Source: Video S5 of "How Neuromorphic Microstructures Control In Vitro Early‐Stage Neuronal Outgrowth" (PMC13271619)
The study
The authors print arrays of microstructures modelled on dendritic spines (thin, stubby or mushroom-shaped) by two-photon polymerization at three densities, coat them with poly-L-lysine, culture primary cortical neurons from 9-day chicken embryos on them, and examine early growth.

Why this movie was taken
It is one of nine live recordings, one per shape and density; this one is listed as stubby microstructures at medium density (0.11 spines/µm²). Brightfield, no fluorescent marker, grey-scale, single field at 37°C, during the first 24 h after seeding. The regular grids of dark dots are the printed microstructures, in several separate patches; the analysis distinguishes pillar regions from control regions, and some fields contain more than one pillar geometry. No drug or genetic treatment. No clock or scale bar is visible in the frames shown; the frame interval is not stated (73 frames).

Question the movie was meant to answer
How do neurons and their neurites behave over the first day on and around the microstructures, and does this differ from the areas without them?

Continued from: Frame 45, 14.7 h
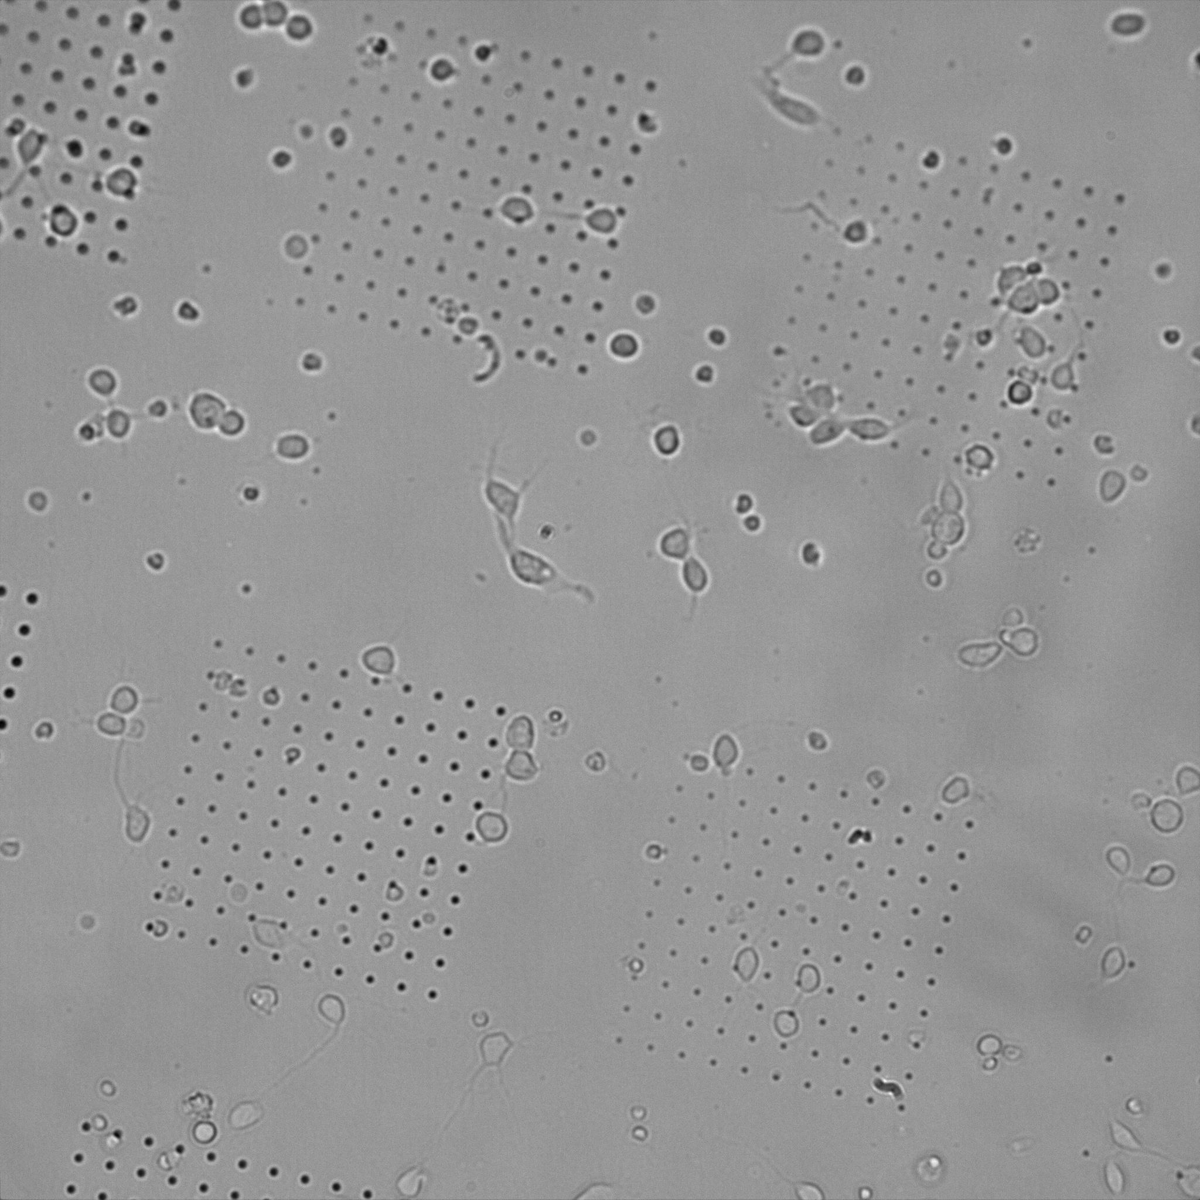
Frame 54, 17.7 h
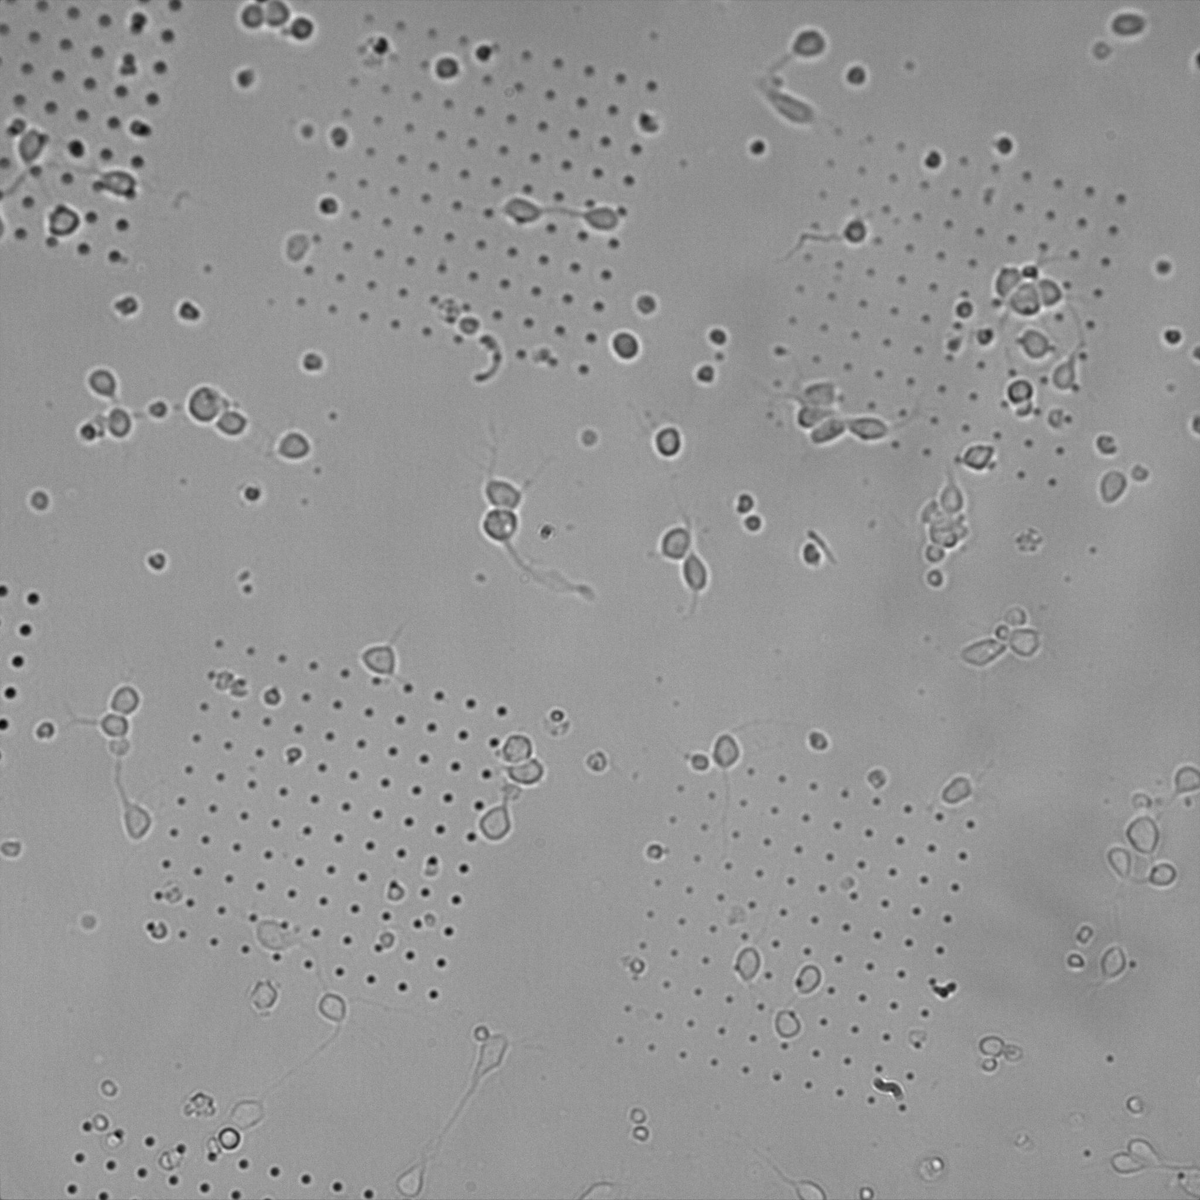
Neurons now shorten the links they have made, and whole somata gather. In the central flat-area pair, the lower soma slides up along the bridge and meets its partner by about 16.7 h, while its free tip stays put and the neurite behind it lengthens. An anchored tip with a moving soma suggests actomyosin and microtubule-motor forces along the bridge, probably aided by cell-cell adhesion. In other cultures, linked neurites under tension are thought to drag somata into clusters [PMC3222678]. At the lower right corner, the spindle and its neighbour snap together between 15.0 and 15.3 h and point jointly along the process to the granular cell. Farther up, a large round neuron shifts against a linked pair and becomes angular.

The multipolar neuron is polarising: by 16.0 h it is elongated toward the soma below, its two downward processes drawn into one thick shaft, perhaps by tension and zippering.

Pillar areas take part. Inside the upper middle array, the link thickens and both somata point along it. Inside the upper left array, the late-settled neuron links leftward to the older pair by about 17.0 h, stretches along that link and sends a fine process out over the array's edge. In the lower left array, a neuron's process leaves the pillars and reaches the soma below by about 15.7 h, apparently forming a three-cell chain. Pillars block neither consolidation nor crossing of their border.

The tailed soma's kinked thread swings again, weakening the case that it is an anchored neurite.

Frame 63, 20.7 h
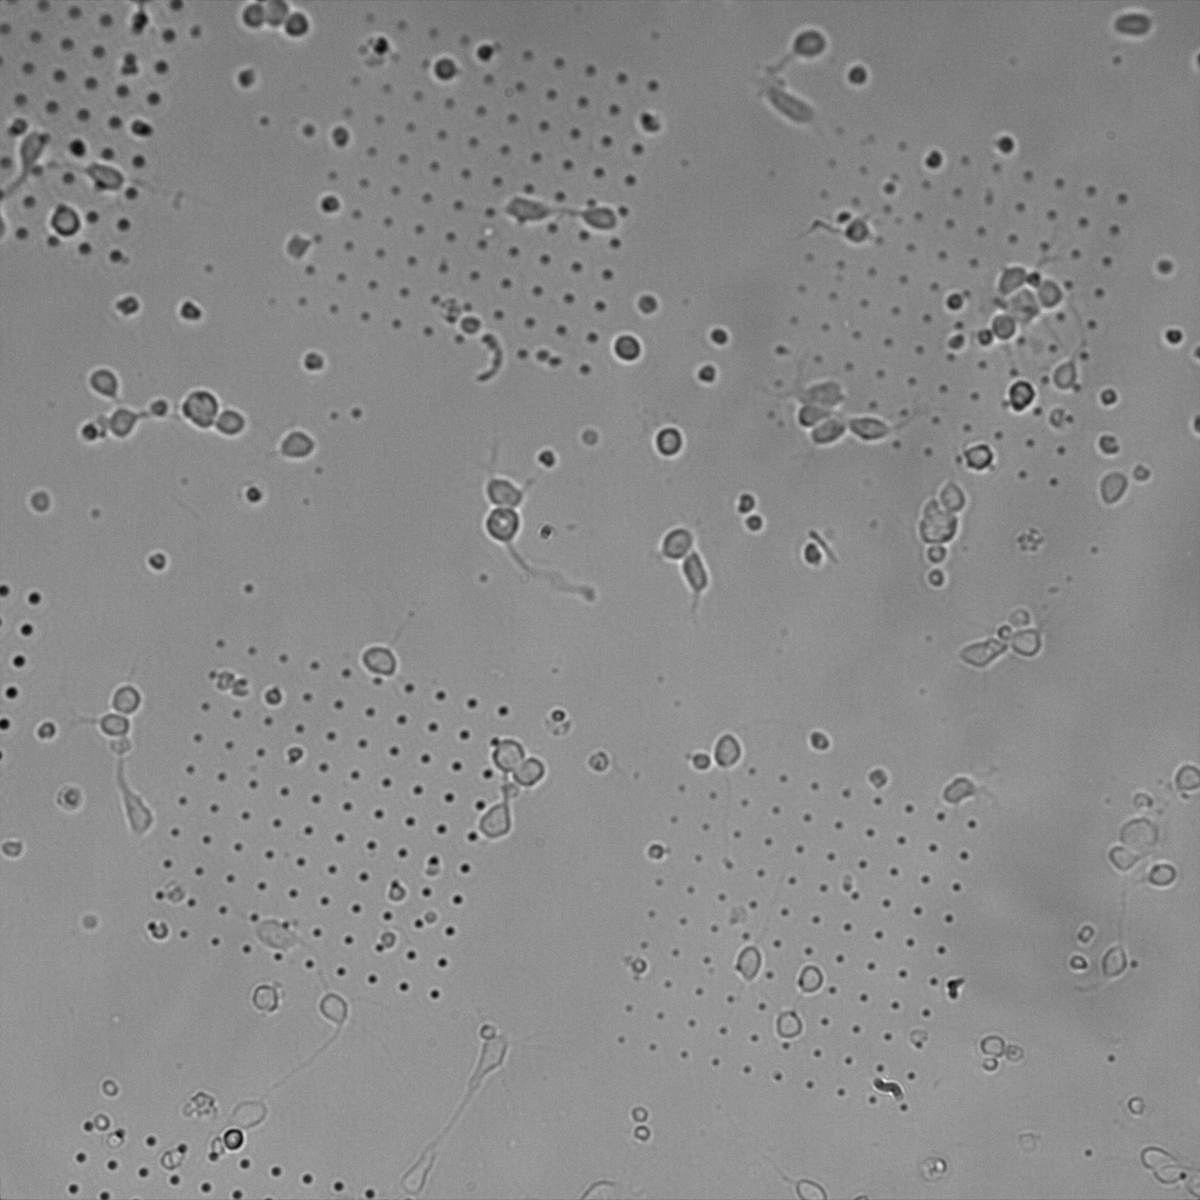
Neurons are using their links to gather. At the lower right corner, two joined neurons slide together along their shared process until they rest against the granular cell by about 19.7 h. Inside the upper right array, the oval soma below the former trio jumps against the cluster's lower side between 20.0 and 20.3 h, leaving a faint footprint; so abrupt a step suggests sudden release of adhesion under tension. In the upper left array, the late-settled neuron's soma advances toward its linked partner by about 19.7 h, and its other process extends beyond the array. In the upper middle array, the left soma stretches along a shorter, thicker bridge. On flat substrate left of the lower left array, the lower soma elongates into its neurite. These shapes fit actomyosin and microtubule-motor forces working against adhesive contacts, on both surfaces. Below the upper right array, the tapered group compacts into a rounded mass.

The polarised neuron between the lower arrays fans fine processes from its upper end while keeping its thick shaft, so polarising has not ended its exploration.

Inside the lower right array, the rightmost soma keeps its thin link to the lower one without moving closer, so a contact need not shorten. At far right, the large soma swells and turns pale by 18.7 h, possibly early injury, while a neurite from below remains against its group. The spiky cell below the lower left array smooths out, weakening my injury reading.

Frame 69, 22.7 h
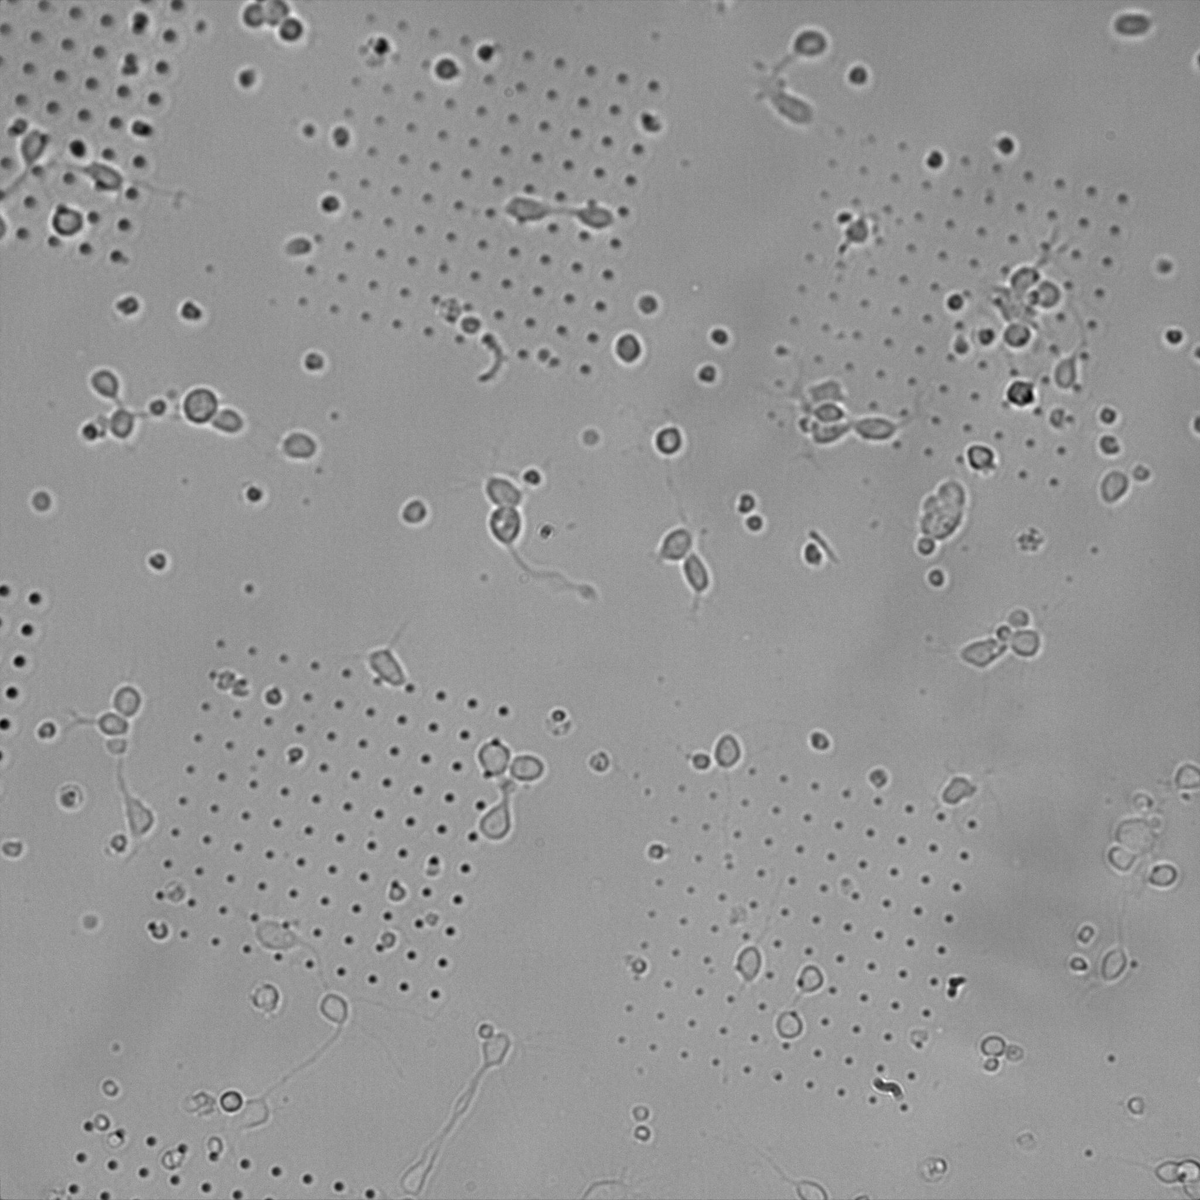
The neurons are tightening their groups while still sending out new fine processes. Below the upper right array, the compacted group draws in further, and the boundaries between its somata are harder to see. This fits strong cell-cell adhesion with cortical contraction rather than fusion.

Inside the lower right array, the link between the rightmost and lower somata thickens. On the lower left array's upper edge, an oval neuron becomes angular and elongates until its soma touches the next pillar along the edge. A short process had pointed to that pillar since the recording began, so the soma seems to have pulled itself along an anchored process, the best candidate here for pillar traction. Two other processes point away over flat substrate, and this is one cell.

On flat substrate, the linked neuron below that array extends long, fine processes, and the upper cell of a close pair in the centre shows one reaching to the round cell above it. A dark body that landed beside the two-process neuron by 20.7 h moves against its soma, apparently along its neurite. The polarised neuron's thick shaft now shows an elongated opening, either two strands parting or a swelling outlined by its edges, so bundling is possible but unproven.

The upper right tailed soma's thread shortens and swings again, favouring a loosely attached fragment. A new cell reaches flat substrate by 22.3 h. One edge cell apart, pillars show no clear advantage.

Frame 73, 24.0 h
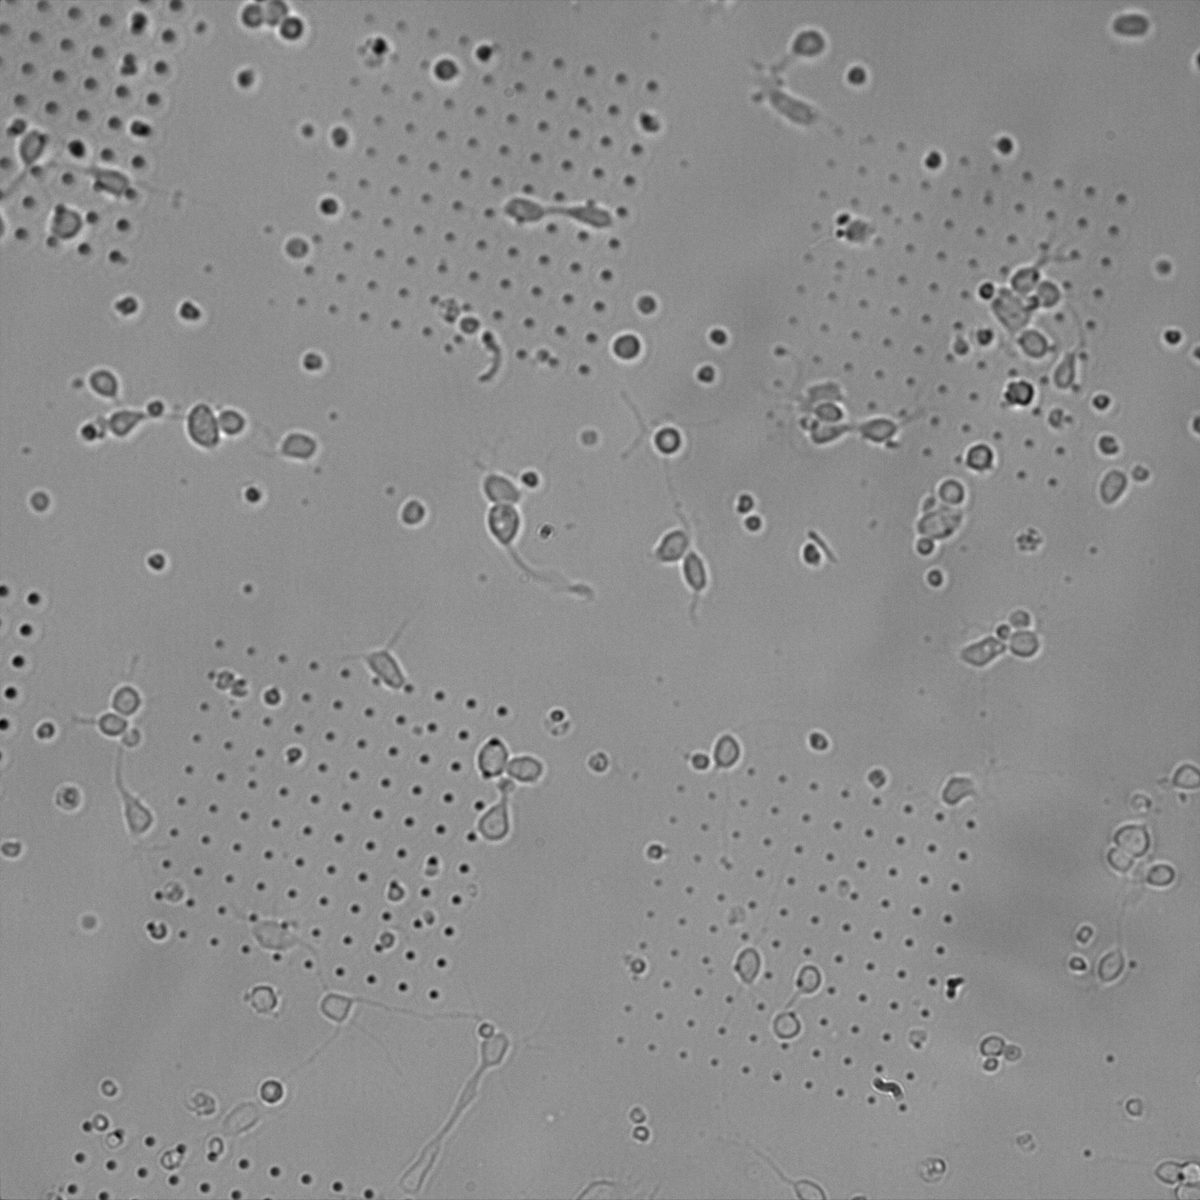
The neurons end the first day linking up over longer distances while rearranging the contacts they already have. On flat substrate below the lower left array, the linked neuron's fine process reaches, or almost reaches, the small body atop the polarised neuron between 23.7 and 24.0 h. Its soma turns angular as the older link thins and the lower soma shifts away, perhaps because tension has moved to the new side. In the centre, the close pair's process to the round cell above stays continuous, and that cell shows a kinked thread on its far side from about 23.0 h, which could be its own outgrowth or a captured fragment.

Below the upper right array, the compacted group begins to separate again into distinct rounded somata, supporting adhesion rather than fusion. The pale, swollen cell at far right regains a compact outline, so my injury reading was probably wrong.

Among the upper right pillars, a cluster member becomes larger and polygonal as its neighbour moves back down, nearly to the site it had left about three hours before, so that gathering was reversible. An upper left soma also turns angular.

Through 24 h, neurons sprout, link and pull together on both surfaces; any pillar effect needs counting across fields.

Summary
These neurons rebuild their processes through probable actin-driven exploration. Some processes later thicken, consistent with microtubule entry or added strands, and contacts allow cells to pull on one another. None of this machinery is labelled. At 0 h most cells were compact, but several already had processes and a few pairs were linked, on pillars as well as flat substrate. Through about 12 h, sprouts repeatedly grew, shortened and regrew while new cells settled and a few damaged ones collapsed. On flat substrate, a bridge joined the central pair by 3.7 h and a fine thread joined a neuron to a pair left of the lower left array from about 5 h. Soma gathering began early: two flat-area neurons met by 1 h, and a linked soma at the upper right array's edge slid toward its partner at 4–7 h, closing about a third of their spacing. Inside the upper middle array, two neurons linked between 13.0 and 14.0 h. Gathering then became commoner: somata met at the lower left array's edge by 14.0 h, at the lower right corner by 15.3 h and in the central pair by about 16.7 h. Small bodies also moved along neurites to somata at least twice. By 24.0 h, small groups and several longer links coexisted with isolated round cells, while some contacts had failed or loosened. No continuous network had formed.

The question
Partly. The movie shows how neurons behave on both surfaces, but not whether pillars change it. Attachment, sprouting, retraction, linking and soma displacement occur on both, and most somata followed on either surface ended within about a third of a soma diameter of where they began. By 15.7–17.7 h neurites leave the lower left and upper left arrays over flat substrate, so pillars block neither growth nor exit. Apparent guidance is ambiguous: the straight process at 13.0 h also aimed at a neighbour, and the inward point at 5.7 h was lost by 6.3 h. Pillars did not reliably hold cells, since one linked soma slid past the pillar it touched at about 6 h; the best case for traction is one neuron on the lower left array's edge that stretched to the next pillar along a short process by 21.7 h. In mouse neurons, closer-spaced pillars do orient the first bud and later axon [PMC3681759]; here pillars stand about one soma diameter apart, so weaker effects could be missed. Area and cell density were not corrected for. Shape and density effects need counts across the other recordings.

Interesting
1. The central pair's lower soma reaches its partner while its opposite tip stays put (14.0 versus 24.0 h), and linked somata in the upper right and upper left arrays also advance along their links. This suggests soma translocation between an anchored tip and a pulling contact; tension in linked neurites has been proposed to cluster somata [PMC3222678]. The movement is clear; the force is a guess. Blebbistatin, dynein inhibition or laser-cutting the bridge would test it.

2. That same neuron was strongly vacuolated at 0 h, yet survived and grew a long neurite. Vacuoles may reflect membrane turnover or recoverable dissociation stress rather than commitment to death. Survival is clear, but this is one cell. Dextran uptake and a death dye, tracked across many vacuolated cells, would distinguish these.

3. The multipolar neuron reached a soma below by about 14.7 h, then elongated toward it as two fine processes became one thick shaft. Contact and tension may direct polarity, and the shafts may zipper; in mouse olfactory axons, zippering reflects adhesion competing with tension [PMC5478281]. The elongated opening in the shaft by 22.7 h could be strands parting or a swelling. Confidence is moderate for the sequence, low for cause. Axon and microtubule reporters, plus severing the contact or micropipette pulling, would test it.

